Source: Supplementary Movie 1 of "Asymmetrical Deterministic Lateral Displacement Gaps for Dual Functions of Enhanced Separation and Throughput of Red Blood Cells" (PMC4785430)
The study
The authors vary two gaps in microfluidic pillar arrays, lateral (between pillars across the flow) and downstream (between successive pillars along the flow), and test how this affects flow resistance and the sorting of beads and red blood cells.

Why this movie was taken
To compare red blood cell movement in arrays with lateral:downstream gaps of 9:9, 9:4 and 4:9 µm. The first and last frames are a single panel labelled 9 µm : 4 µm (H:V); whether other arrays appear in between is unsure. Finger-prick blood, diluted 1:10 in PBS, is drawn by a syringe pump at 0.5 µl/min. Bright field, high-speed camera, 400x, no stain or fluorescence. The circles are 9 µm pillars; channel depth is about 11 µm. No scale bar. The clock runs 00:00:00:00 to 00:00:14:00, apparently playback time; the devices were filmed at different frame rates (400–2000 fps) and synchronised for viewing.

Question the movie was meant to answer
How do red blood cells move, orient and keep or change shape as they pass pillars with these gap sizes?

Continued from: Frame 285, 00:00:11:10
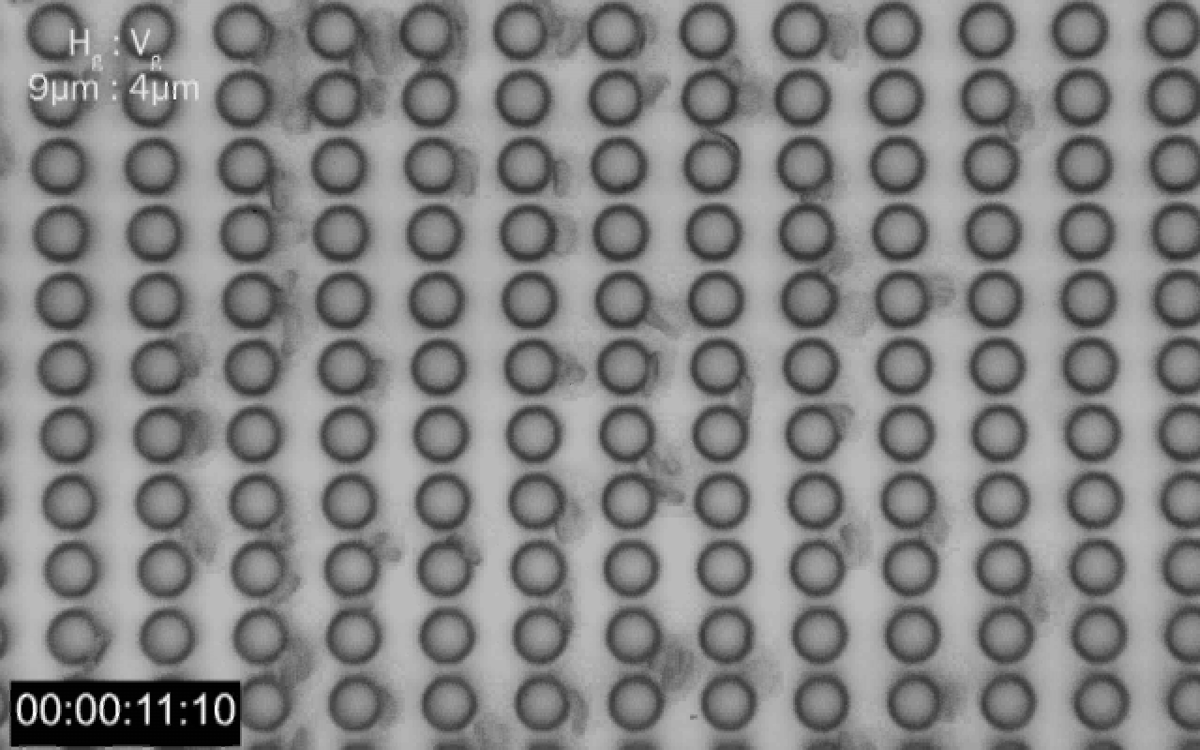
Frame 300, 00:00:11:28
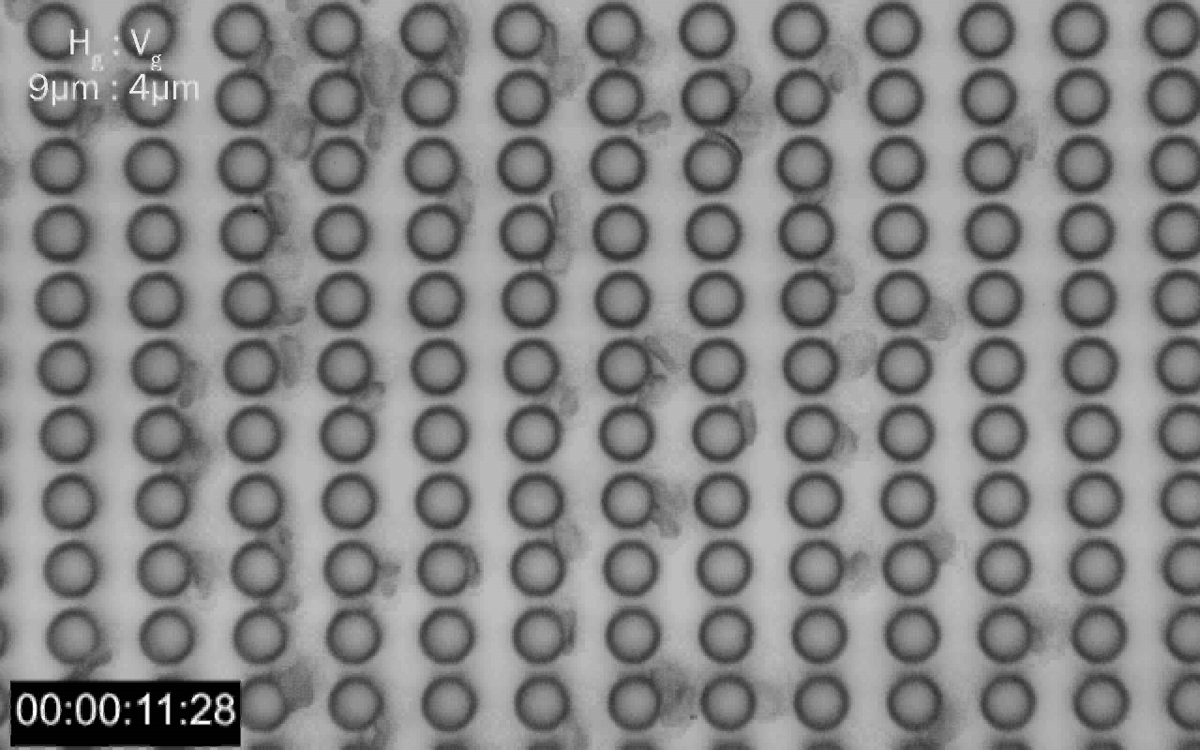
Red cells are being packed together and separated by uneven flow beside the pillars, so some shapes that look distorted are really pairs. Next to the column left of centre, a narrow upright cell gains about 8 µm while the cell ahead gains about 4 µm, and the two now lie almost end to end like one long cell. The lobed mid-array profile briefly resolves into an oblique cell behind a crosswise one before they merge again, so overlap now looks likelier than the folding I suggested. The dense upper-left group partly resolves into rimmed discs and narrow edge-on profiles.

The cells held at the gaps barely move down the array while neighbours advance 4–8 µm. The thin arc near the top stays on its pillar's shoulder, probably an edge-on disc bent over the post. The cell toward the upper right slides about 1 µm deeper into its gap, away from its lane. The lower-left cell stays wholly within its gap, while another cell stands crosswise in the lane beside it. No crossing is complete, while a pale disc keeps its rounded outline over 6–7 µm of travel.

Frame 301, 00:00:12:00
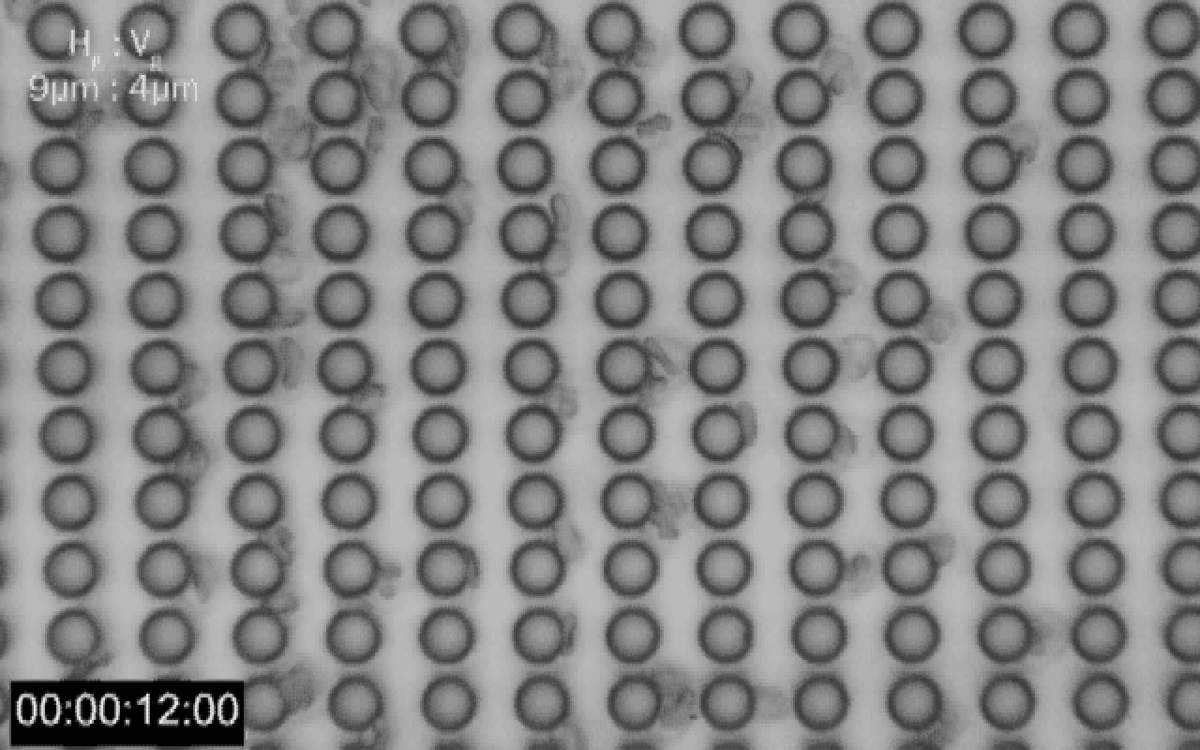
The red cells have not measurably moved over these two clock frames. No cell completes a crossing of a 4 µm gap or changes its tilt, so the bumping evidence stands as it was. Two cells, at lower left and toward the upper right, still lie inside their gaps after the refresh, so they are real.

Another compression refresh helps separate neighbours from deformed cells. The pair beside the column left of centre now shows a slender outlined cell followed by a rounder, paler one, supporting two cells in different orientations over one long cell. Near mid-array, a narrow oblique cell with two fine edges lies beside a paler profile, with a small creased one just downstream. The pale disc further right regains a rim around a lighter middle, as expected of a biconcave cell seen nearly face-on and little distorted. The lobed cluster lower down stays ambiguous between overlap and folding.

The arc near the top keeps its place on the pillar's shoulder and still follows the curve of the post. A pale neighbour now overlaps its outer side, so its thickness can no longer be read cleanly.

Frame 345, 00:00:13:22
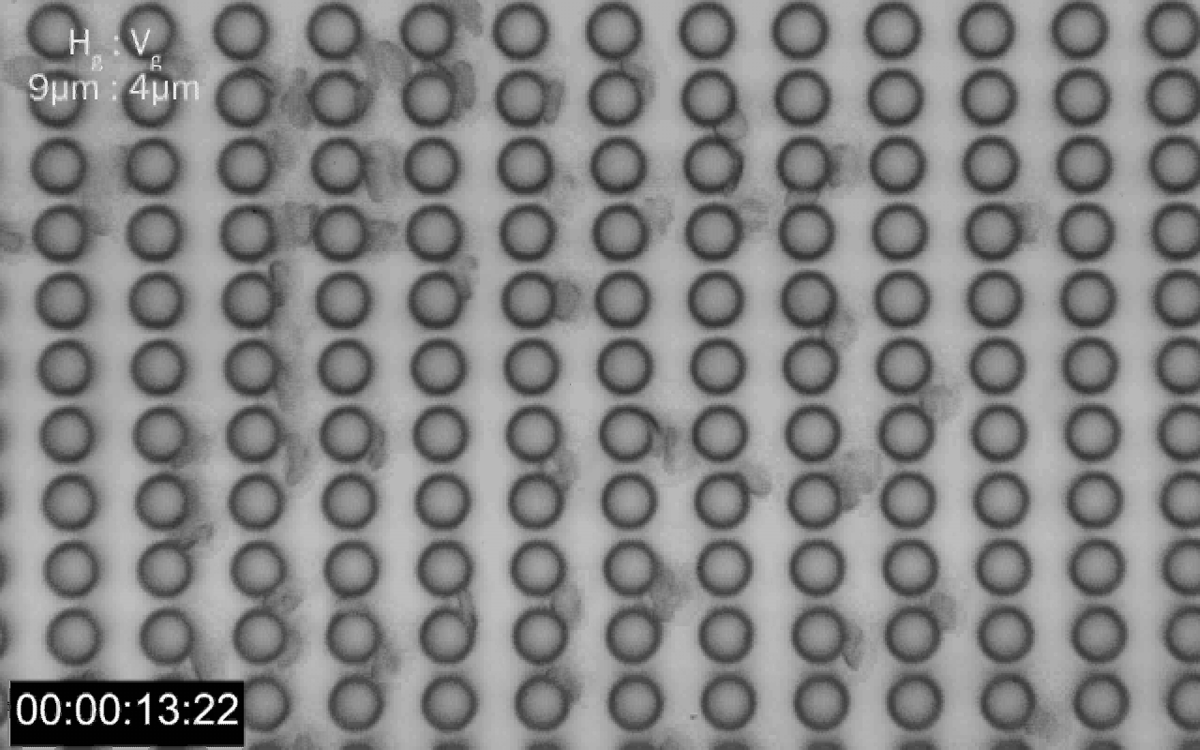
Two red cells are being drawn slowly through 4 µm gaps, against the bumping that predominates. At lower left, the cell inside its gap has shifted toward the far side: its trailing edge has left the lane-side mouth and its leading edge now turns over the far shoulder of the next post, facing the neighbouring lane. Toward the upper right, another cell has moved fully into its gap and is roughly centred there. Probably both ran closest to their posts, in the thin layer of flow that passes between successive pillars. Neither has yet come free on the far side.

Uneven flow beside the posts is again gathering cells. Right of centre, a pale, rounded disc travels about 22 µm down its lane and catches a darker cell that gains only about 9 µm beside the pillar, until the two overlap as one lobed shape. Seeing the merger makes overlap, rather than folding, the best reading of this cluster.

Just left of them, a narrow upright cell turns crosswise at a gap, then broadens compactly on the next pillar's shoulder: another bump. The arc near the top slides from shoulder to flank, so this cell, once wholly inside a gap, was returned to its lane. Denser cells arriving at upper left nearly fill some 9 µm throats.

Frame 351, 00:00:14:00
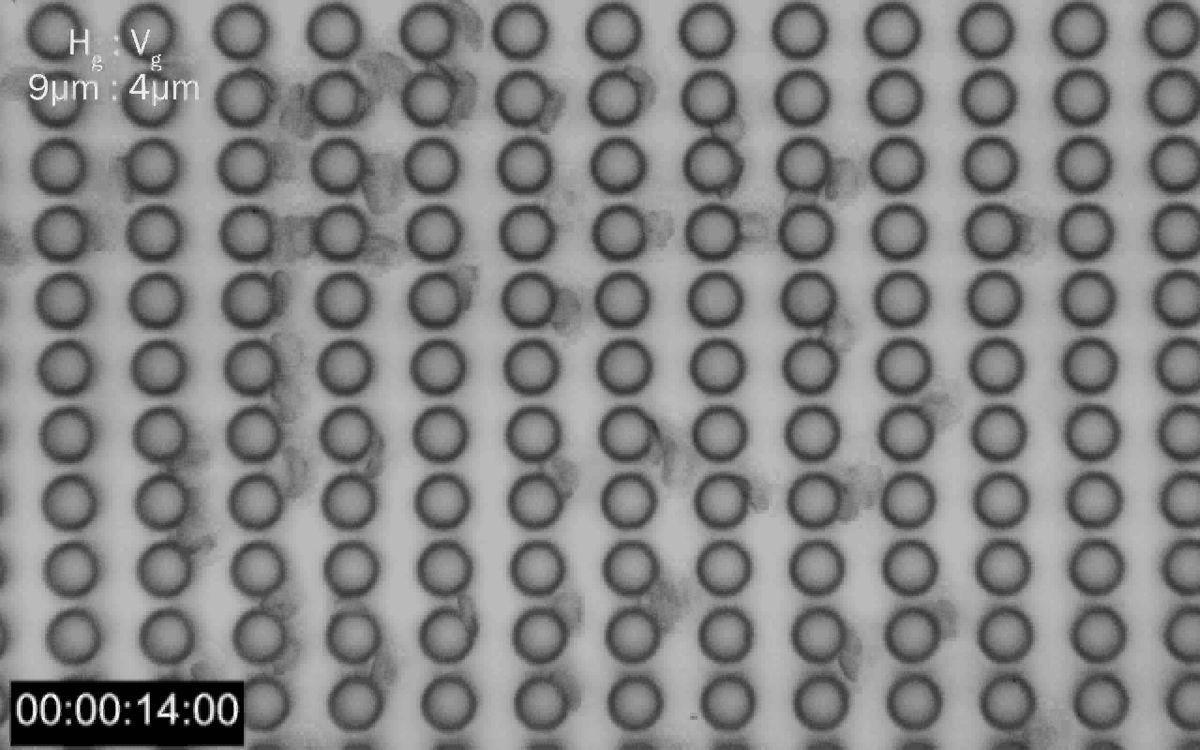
The red cells advance only about 2–3 µm, so most keep the orientation they had and bumping still predominates at the end of the movie. Two cells remain inside 4 µm gaps. The one at lower left lies toward the far mouth, its leading edge bent over the far shoulder of the post below, so it is probably slipping into the neighbouring lane, a zigzag step. The one toward the upper right spans its gap from mouth to mouth and could still go either way. Neither exit is shown.

A profile right of centre lies across its lane as it enters the 9 µm throat, again showing that cells need not turn upright there. The slender cell at lower right stays nearly upright as it slides off its pillar.

Sharper detail separates the long shadow beside the column left of centre into successive rounded rims, supporting a train of cells over one stretched cell. The merged pair right of centre still travels together, lobed, so close neighbours can move as one unit, at least briefly.

With only the 9:4 array seen, the effect of narrowing the downstream gap remains untested here.

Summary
Human red blood cells are biconcave discs whose thin, flexible shape gives them an effective size that depends on orientation. Here lane flow carries them past 9 µm pillars whose rows shift by about 0.4 µm. Most cell shadow lies beside the flank toward which successive pillars shift, and in more than 200 gap passages no cell is seen to come free on the far side, which fits bumping. A zigzagging cell would cross only about once in 43 rows, so a few passes alone prove little.

Shear between post and lane tumbles many cells. A cell at the left edge turned crosswise at a gap at 01:24, kept turning the same way, and completed a net revolution by about 08:18. It flipped at alternate gaps (01:24, 07:00, 12:06) and slid lengthwise past those between; two other cells did likewise. Others turned at nearly every row or passed several rows without turning.

A few cells were detained in 4 µm gaps. Some returned to their lane, but two lay inside gaps at 14:00, one with its leading edge over the far shoulder, probably crossing. Pale discs farther into the lane overtook cells near posts, so many apparently distorted shapes were overlaps. Denser cells arrived at upper left from about 11:10.

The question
The movie answers the question partly. In the 9:4 array, cells move along the 9 µm lanes, tumble in a consistent direction, and are mostly bumped past the gaps. Shape is often kept: rimmed discs at 07:24 and 09:18 and the slender edge-on cell at 09:18 look little distorted. Cells can also bend: near the top, a thin profile wrapped about a quarter of a post (05:10), lay straight inside the next gap (09:18), and wrapped the next post (10:24). Elsewhere projection and overlap prevent clear separation of folding from rotation. Bumping is not absolute, since cells enter the 4 µm gap edge-on and one is probably slipping through at the end. The 9:9 and 4:9 arrays do not appear, so the effect of gap size is untested, and playback time gives no true speed.

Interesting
First, pillars may set the rhythm of red cell tumbling. Three cells that ran close to their posts flipped at alternate gaps and slid lengthwise past the others, so a half turn took two rows and effective size probably varied with the same period. I am fairly confident of the pattern in these cells, less of how general it is. Tracking single cells at raw frame rate while varying flow, row spacing and membrane stiffness (for example with glutaraldehyde) would test it.

Second, red cells may gather through unequal speed alone. A faster pale disc caught a slower cell beside a pillar (13:22), and the pair moved together (14:00). I am confident of the meeting, less so of the cause, since adhesion could hold the pair afterwards. Comparing washed cells in albumin with cells in plasma, at several dilutions, would test it.

Third, cells running closest to the posts may sit near the boundary between bumping and zigzag. An empirical rule (PMC10043002) would put the critical size near 2 µm if the downstream gap did not matter, close to the 2.7 µm apparent size of flow-aligned discs elsewhere (PMC4213443). One cell near the top was caught in two successive gaps (by 01:24 and around 09:18), taking about two and a half times as long per row as ordinary flank cells, yet stayed in its lane. Another, at lower left, lay in its gap from about 07:24 and by 14:00 had moved toward the neighbouring lane. I am confident of the detention, moderately of the crossing; a stiff or sticky cell is possible. Longer recordings with a membrane dye and mixed rigid and normal cells would test it.

